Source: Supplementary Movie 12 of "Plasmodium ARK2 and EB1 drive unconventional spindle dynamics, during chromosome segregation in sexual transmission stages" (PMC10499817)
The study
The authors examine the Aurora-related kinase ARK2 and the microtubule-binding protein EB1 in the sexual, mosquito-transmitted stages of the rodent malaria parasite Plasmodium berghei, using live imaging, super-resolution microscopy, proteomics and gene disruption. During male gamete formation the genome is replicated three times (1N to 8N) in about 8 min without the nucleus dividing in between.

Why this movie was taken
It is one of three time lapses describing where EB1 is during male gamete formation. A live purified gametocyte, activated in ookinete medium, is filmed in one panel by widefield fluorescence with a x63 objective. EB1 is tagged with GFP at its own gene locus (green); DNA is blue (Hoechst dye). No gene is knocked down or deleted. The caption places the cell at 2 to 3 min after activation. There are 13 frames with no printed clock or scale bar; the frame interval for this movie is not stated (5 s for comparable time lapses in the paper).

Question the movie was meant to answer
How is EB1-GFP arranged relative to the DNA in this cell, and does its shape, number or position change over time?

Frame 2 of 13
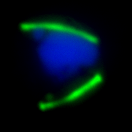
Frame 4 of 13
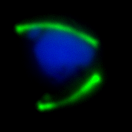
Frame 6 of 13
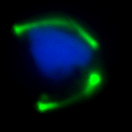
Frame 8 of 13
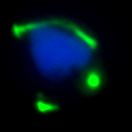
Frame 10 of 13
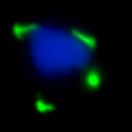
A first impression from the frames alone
Bending is concentrated at a kink where EB1 density drops. Frames: as the bundle bows away from the DNA, the rod stays bright and straight while the middle curves. The sharpest bend in frame 7 lies at their boundary, and the bow relaxes by frame 8, just before the middle is lost. Established knowledge: thick crosslinked bundles resist bending better than thin ones. Inference: the boundary may mark the end of a stiff half-spindle, with a thin, flexible midzone under compression, so the kink could show where half-spindle and midzone meet before they part. Nuclear-envelope shape or bending through the focal plane could look similar.

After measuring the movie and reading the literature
A malaria spindle folds before it splits
In one dividing malaria parasite, a spindle seen in a single focal plane bows outward and folds inside its dimming middle shortly before it splits; a fold at the dimmest stretch was measured in 2 of 7 spindles, while 3 of the 7 stayed straight.

During male gamete formation the malaria parasite builds spindles along an undivided nucleus; each lengthens, thins in the middle and parts. The first reader saw one EB1-GFP spindle bow away from the DNA and kink where its bright rod meets its dim middle.

The test against that wording comes first. The peak bend is not on the brightness step but 5.5 to 15.5 px inside the dim side. The relaxation in frame 8 is partial, with two bends. Stiffness, compression and microtubule number could not be tested from one focal plane with separately scaled frames.

What is seen is real. From frame 4 to 7 the contour grew from 73 to 82.5 px but the chord only from 70.8 to 73.6. Peak curvature rose from about 1.4 to 4.4 deg/px, with 37 of 64 degrees turning within 12 px in frame 7. Simulated uniform arcs stayed below 1.5. In frame 7 the fold is at the dimmest point of the bundle.

I then ran one test on seven bundles from five movies. Two fold at the dimmest stretch: this one, and an ARK2-GFP spindle in the last frame of Movie 1. One, in Movie 5, bows as a smooth arc while its contour outgrows its chord. One, the lower spindle of this same cell, bends on its bright ramp. Three stay straight. Folding is therefore neither general nor needed for parting. Contour outgrowing chord occurs in two of seven, and both features together in one.

The best reading, at about 45%, is that some spindles keep lengthening against stalled poles and bow, sometimes folding in a weaker middle. That is inference. EB1 covers full-length spindle microtubules in P. yoelii, but it also follows kinetochores, so the bright rod need not be stiffer. A curved or bulging nuclear surface, and poles turned by basal bodies and axonemes, remain open; both fit some of the other cells.

The source paper prints these shapes without comment in the passages read: Supp Fig. 8E shows this cell's kink, Fig. 2F a V with a dim vertex, and Supp Fig. 4D two bridges that bend before parting. The nearest earlier paper describes arched NDC80 bridges separating into linear rods; buckling is known in yeast. What is left as new is a measured, localised fold in two of seven bundles. 3D imaging of tubulin and the nuclear envelope, with midzone cutting, would decide the cause.

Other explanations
1. Bundle following a curved or bulging nuclear surface (28%). For: NDC80 bridges are described as often arched around the nuclear mass; Movie 5, Fig. 2D and Supp Fig. 4B arc round DNA. Against: in frame 7 the bow lifts off the DNA edge and the bend is local. No envelope marker, so not excluded.
2. Poles turned from outside by basal bodies and axonemes, swinging two arms about a weak link (18%). For: in Fig. 2F and Supp Fig. 4D the poles sit among kinesin-8B axonemes while bridges fold; in Movie 1 one arm swings while the contour/chord ratio stays 1.02. Against: here the contour also lengthens. Can coexist with the main reading.
3. Bending or tilt through focus, or a second out-of-focus strand (7%). For: faint haze above the bundle in frames 1-5; one plane. Against: continuous bundle, progressive change.
4. Tracing or display artefact (2%). Against: uniform-arc simulations do not give it.

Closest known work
Nearest, PMC7340582 (opened at keyword passages): P. berghei NDC80-GFP bridge 'often arched around the nuclear' mass, halves separating into 'two shorter linear rods'. Same arch and rods. Left as new: measured, localised fold inside a dim stretch, in 2 of 7 bundles.
PMC4290452 (opened at passages): fission yeast anaphase spindle under compression; buckling at late elongation, and buckling then breakage in defective cells. Same mechanics proposed; different organism.
PMC10199041 (opened at passages): P. yoelii EB1 covers full-length spindle microtubules; no bending in the passages read.
PMC9018073 and PMC7591757: search abstracts only, not opened.

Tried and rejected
Kink at the boundary: rejected. Uniform arc in this bundle: rejected. Folding as a requirement for splitting: rejected, 3 of 7 bundles straight. Lower bundle as a repeat: rejected. Movie 5 as a sharp-fold repeat: rejected, smooth arc in ARK2 and not dim in NDC80; its first merged-channel traces jumped between lines and its frame 5 red trace cuts across the DNA, so both are discarded. Movie 11 frame 8 trace crosses an already parted gap and is discarded; its frame 6-7 local jogs of 14-15 degrees cancel to a net turn of 1-3. First simulated kinks had clipped arms; replaced by a check. Rod-versus-middle straightness residuals were uninformative.

